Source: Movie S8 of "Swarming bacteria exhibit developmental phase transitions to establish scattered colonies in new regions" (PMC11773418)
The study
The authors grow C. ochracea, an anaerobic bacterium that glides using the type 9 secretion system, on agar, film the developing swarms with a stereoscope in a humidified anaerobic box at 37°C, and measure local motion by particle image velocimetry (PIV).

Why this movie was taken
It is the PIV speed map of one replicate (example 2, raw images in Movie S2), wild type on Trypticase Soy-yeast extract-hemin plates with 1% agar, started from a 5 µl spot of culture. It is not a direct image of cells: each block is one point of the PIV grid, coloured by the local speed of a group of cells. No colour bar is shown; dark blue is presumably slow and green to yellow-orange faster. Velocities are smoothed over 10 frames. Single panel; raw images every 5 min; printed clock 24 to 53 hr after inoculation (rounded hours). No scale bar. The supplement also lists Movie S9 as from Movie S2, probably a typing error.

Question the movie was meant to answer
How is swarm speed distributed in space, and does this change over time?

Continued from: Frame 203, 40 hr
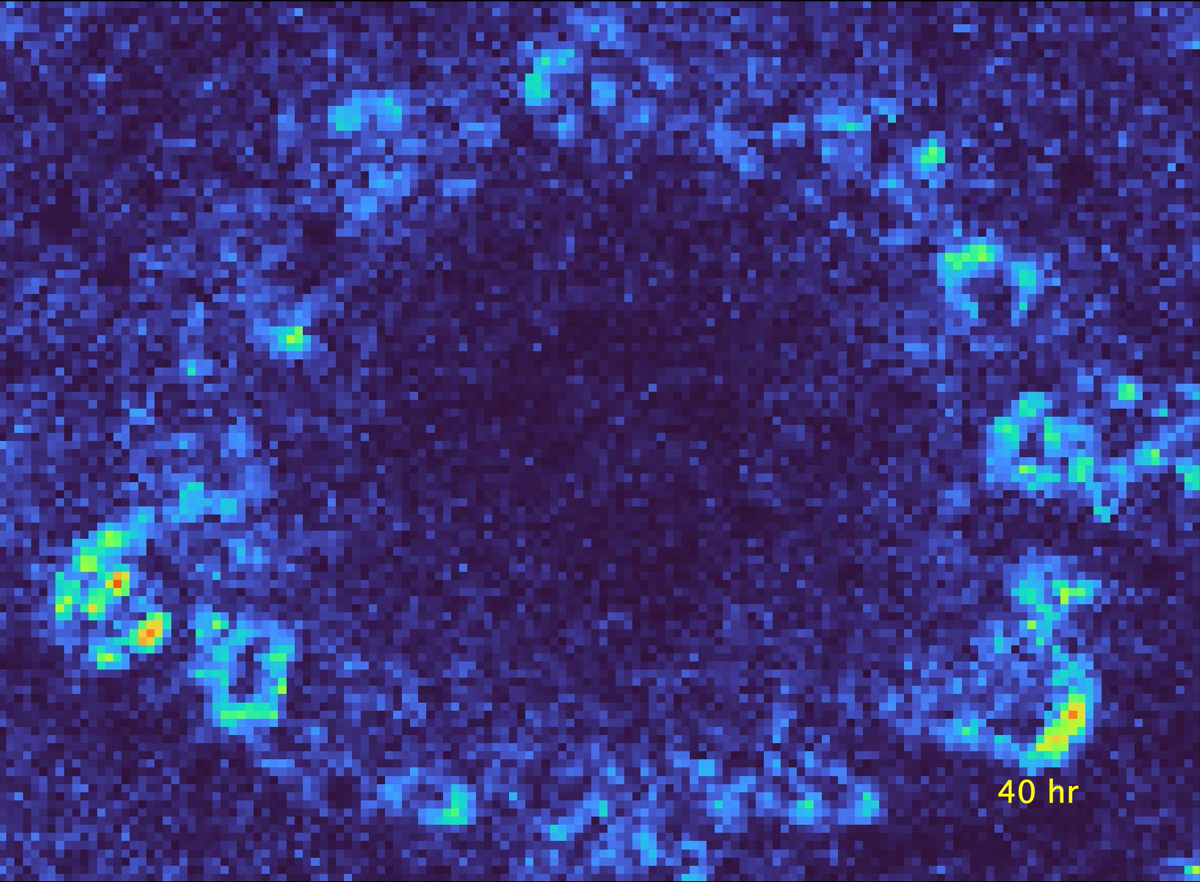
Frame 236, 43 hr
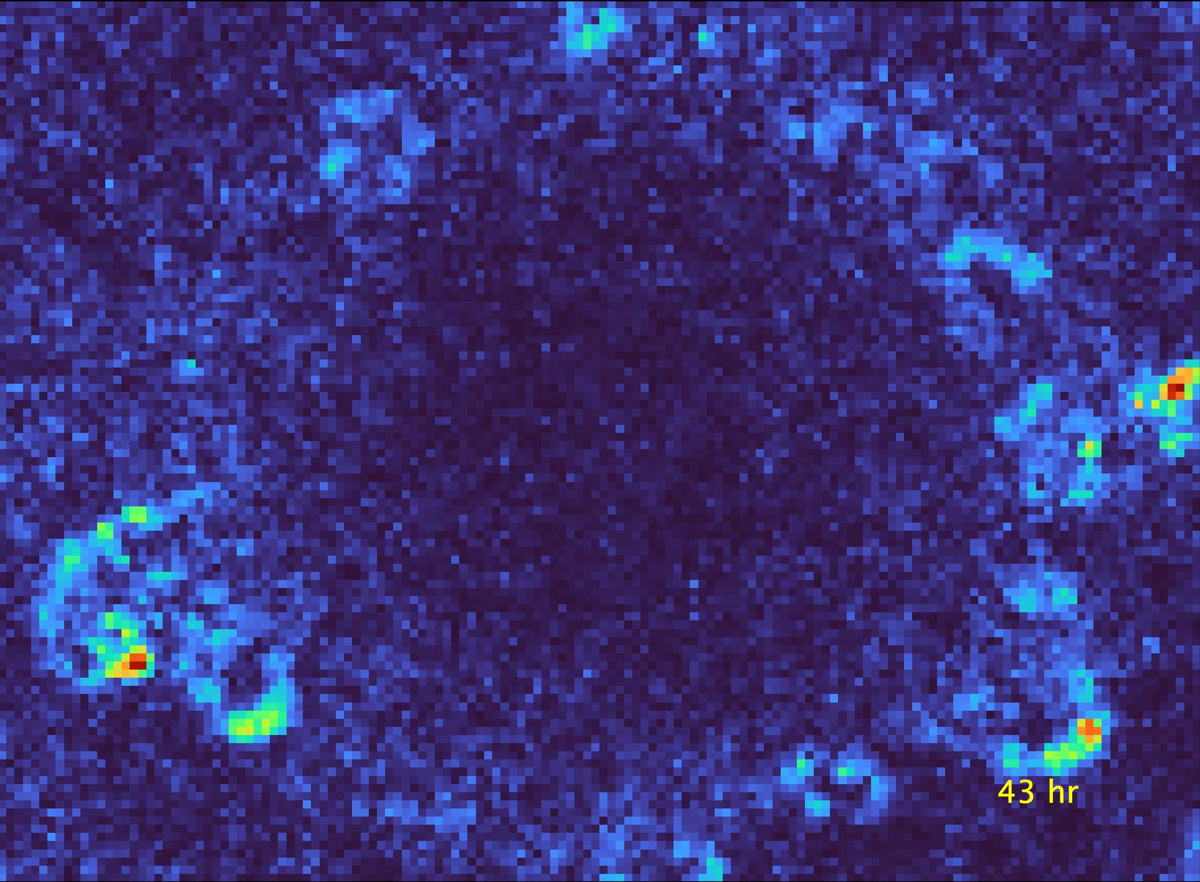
The swarm's fast motion is being concentrated into fewer groups, mostly on their outward-facing sides, while much of the remaining margin weakens. Below the curved projection, the former three-armed junction faded into a slow patch, yet the outer arc of the adjoining group stayed fast for three hours, sweeping slowly outward. Neighbouring rings became similarly lopsided. In the raw images their inner sides are now rows of stationary clumps, whereas the moving side remains a thin band. Probably the outward side still advances because it meets uncolonised agar, while the inner side faces ground that other cells already hold.

The curved projection's outer group accelerated sharply at the edge of the field, peaking near 42 hr, as the ring at its bend became diffuse. That ring's clumps had almost stopped spreading, so its fading is a loss of motion rather than of cells. A faint trail joined the two for a while, but it does not show whether cells passed between them.

Opposite, the multi-spotted cluster organised into one ring around 42 hr, then opened into a broad arc ending in a compact, very fast group. The raw images show the outer hook and the inner loop both spreading from around a new dense clump. The interior stayed still.

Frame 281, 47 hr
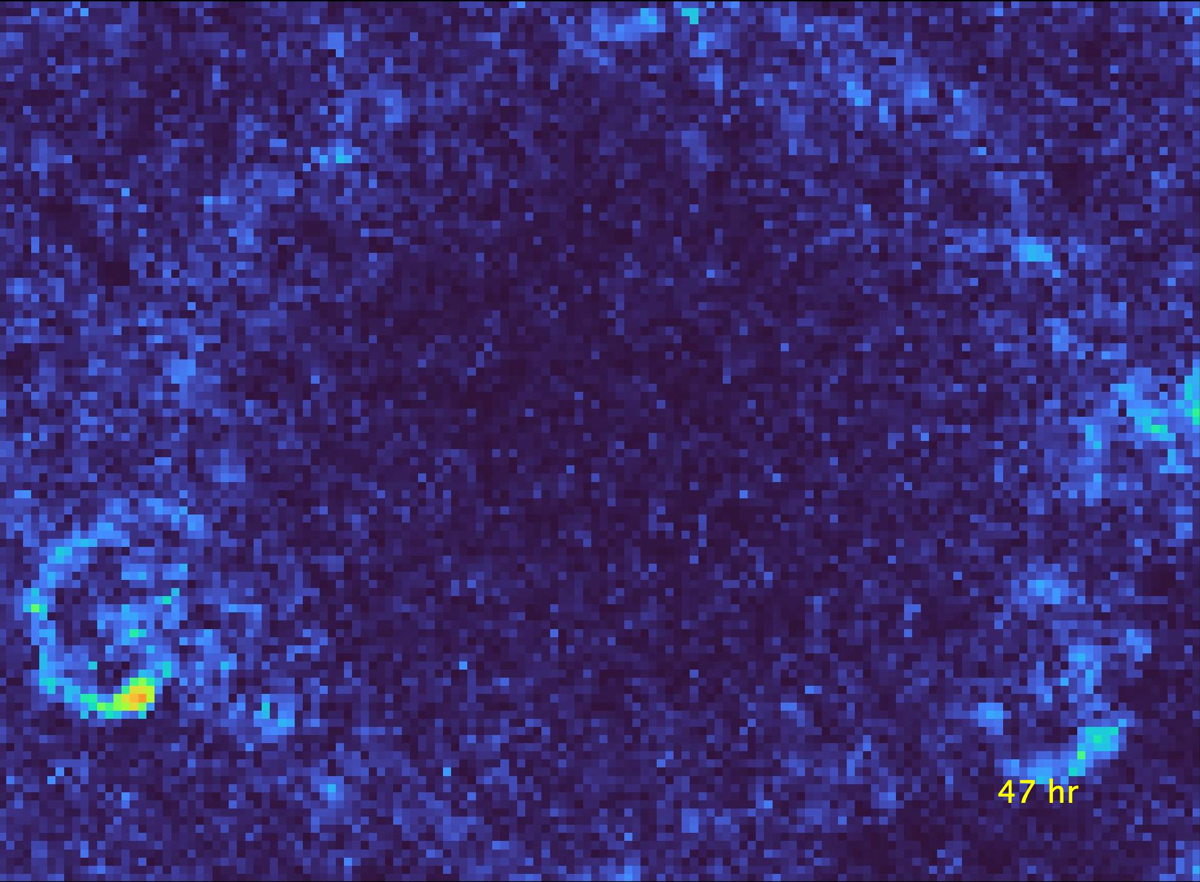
The swarm is losing vigorous motion almost everywhere, and one opening loop now dominates. Beside the hooked projection, the lopsided ring dimmed steadily to a weak patch by about 46 hr, and other margin groups broke up or shrank to spots. In the raw images the cells have not vanished: dense clumps outside the inoculation spot are about five times as numerous as at 27 hr and stay where the bands stalled. Clumping into stationary clusters is therefore probably part of the slowdown, since motile Flavobacterium cells also self-assemble into microcolonies (PMC8481357). Less nutrient, accumulated acid or drier agar could act as well.

The curved projection's outer group slowed after 44 hr and scattered into small patches, so its earlier surge did not become sustained fast motion within the field. The group adjoining the former three-armed junction weakened but still moves on its outward side.

The hooked projection's compact fast group instead stayed fast until about 46 hr, shifting slightly outward. It was one side of the inner loop, which widened until it met the broad arc, leaving a large, nearly closed ring by 47 hr. Even this is now slowing, and its older arc is thickening into beads. The interior stayed still.

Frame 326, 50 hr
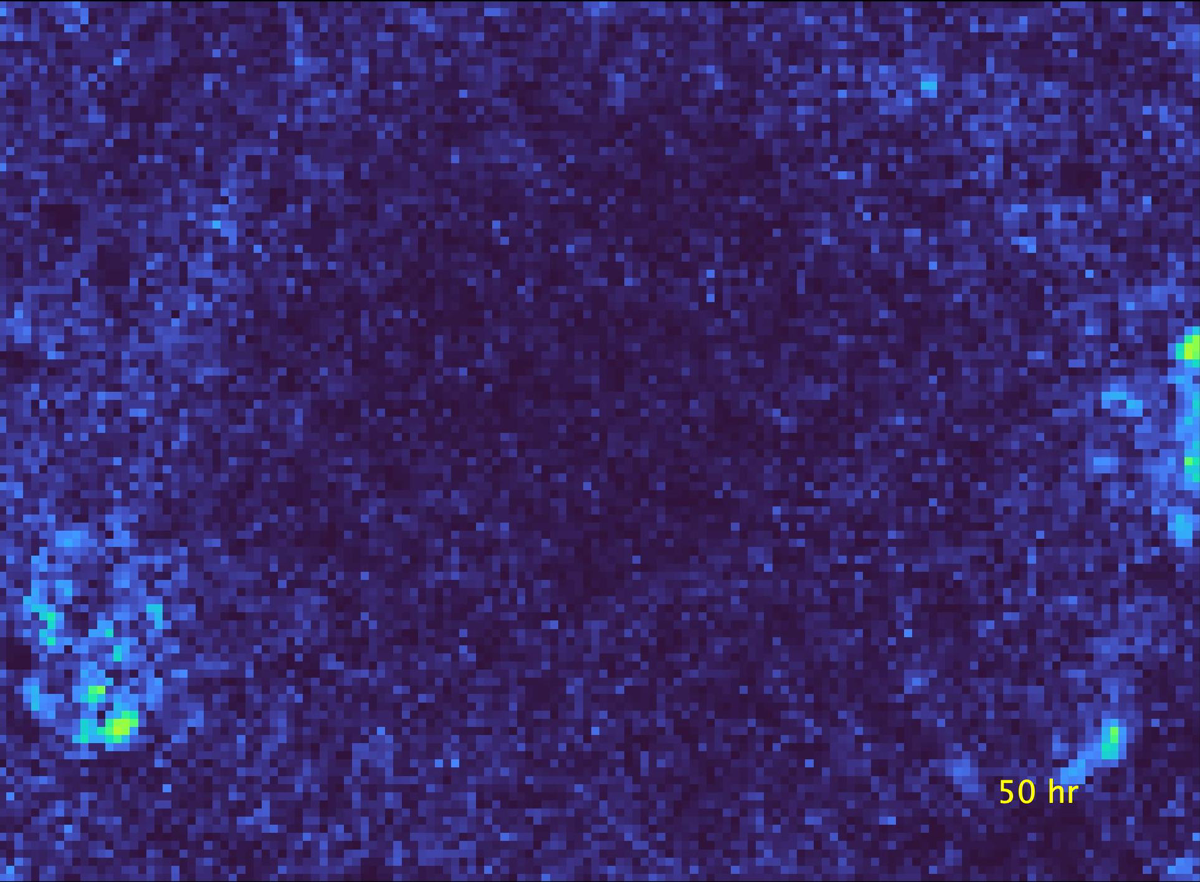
The swarm's last large loop is losing its coherence, while fast motion survives only at a few outward sites. On the hooked projection, the nearly closed ring broke into beads from about 48 hr, and small moving patches filled its slow centre, so by 50 hr it was a mottled cluster of similar overall size. In the raw images the older arc has become a row of compact, nearly stationary clumps, spaced along the former band, and another large clump sits inside. The side still made of a thin band kept sweeping outward, and it holds the fastest patch, vigorous until about 49 hr and then slowing. Probably cells gather and adhere at intervals along a band, which drains the stretches between clumps and stops the front from advancing as one.

The curved projection's outer cells sped up again at the field's edge, peaking near 49 hr, though less strongly than around 42 hr. The arc near the former three-armed junction also persists, shortened and creeping outward, with a dense clump at one end. Meanwhile, most of the remaining margin sank towards background speed around the still interior. Outer cells may retain fresher nutrients or less acid, and have had less time to clump, which could delay their decline.

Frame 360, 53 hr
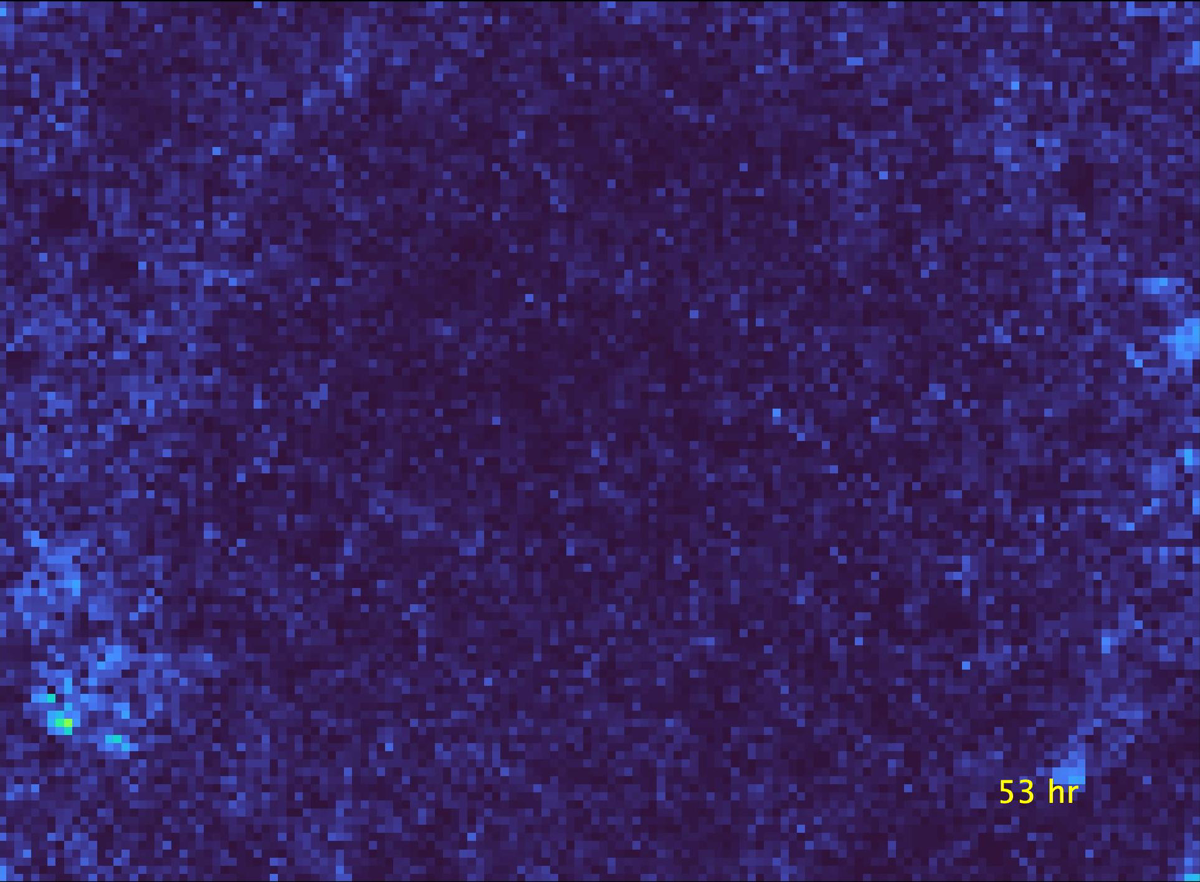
The swarm is close to the end of vigorous motion, and even the outer groups that held out longest are now slowing. The curved projection's outer cells flared once more in one compact group at the field's edge near 51 hr, more weakly than at 49 hr, then faded to weak motion by 53 hr. The arc near the former three-armed junction lost speed at its original fast end, while its opposite end took over until about 52 hr and then dimmed. In the raw images a dense clump occupies the end that slowed first, and a thin band continues on the other side, so the remaining motion probably belongs to cells not yet gathered into a clump.

The hooked projection's cluster did not re-form a ring. Its previous fastest patch faded, and another on the same outward side sped up from about 52 hr, leaving the fastest group in view while the inward-facing part quietened.

These late, local bursts show that some groups can still move, so the decline is gradual and reaches outer cells last. Clumping, a shortage of nutrients or acidification could each cause it. Cells leaving the field could also explain part of the loss at its edge.

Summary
Capnocytophaga ochracea glides using adhesins that, in related bacteria, are moved along the cell by a motor coupled to the type 9 secretion system. At 24 hr, fast groups formed a broken ring around a nearly still core, the inoculation spot. By 31 hr the active zone had moved outward and sent out projections. The raw images of the same swarm show that these streaks are thin bands of cells, which sweep outward across their own length. Many bands closed into loops around slow centres, and the loops opened from a fixed centre rather than mainly turning. The fast-moving area peaked near 35 hr, at about two and a half times its 27 hr extent. From about 38 hr the loops slowed, and their rims thickened into clumps that stayed in place, while the quiet region grew from the core to most of the interior. By 43 hr, fast motion was confined to fewer, mostly outward sites. It declined broadly by 47 hr, with weaker local bursts until about 52 hr, probably through clumping and perhaps because nutrients ran short or acid accumulated.

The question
Swarm speed is uneven in space and changes with time. Fast cells stay in small groups at or beyond the margin, separated by slow stretches, while the interior is near background speed. This active zone moves outward from 24 to 38 hr (24, 31 and 38 hr frames), changes from patches and streaks into loops and arcs (35 and 38 hr), is most extensive near 35 hr, narrows to a few outward sites (43 hr), then nearly disappears (53 hr). The movie answers the question clearly for relative speed. It answers only partly overall, because it shows no scale, direction or cell density, smoothing hides brief events, and some cells may leave the field. Speed here is how fast a visible band shifts between images, so gliding of cells along a band may be missed. This is one replicate, although the vectors of another also point across bands of cells.

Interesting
First, ring-shaped groups recur around the margin (35 and 38 hr) and look like vortices in speed alone, but their rims move outward on all sides. I am confident of the expansion. A weaker counterclockwise drift also accompanies several loops. In Capnocytophaga gingivalis, swarms are circular, new circles arise at the edge, and cells move at about 20 µm per minute (PMC10434198), so circling by single cells could escape images taken every 5 min. Filming labelled cells every few seconds would reveal whether they glide around the rim while the loop opens.

Second, a band can look very fast yet shift only slowly, as at the projection tip near 31 hr. Its sideways sweep accounts for the measured speed, so hidden circulation is unnecessary; I am fairly confident. What pushes a whole band sideways is open. Imaging cell orientation at its front would show whether cells point across or along it.

Third, loops break into regularly placed, stationary clumps as their motion fades (40 to 50 hr), and dense clumps stop increasing in number soon after 47 hr. Clumping may stop the swarm, or cells may clump because they have stopped; I am unsure. Adding fresh nutrients or buffer beside a stalling loop, or dispersing a clump onto fresh agar, would help separate adhesion from shortage and acidity.

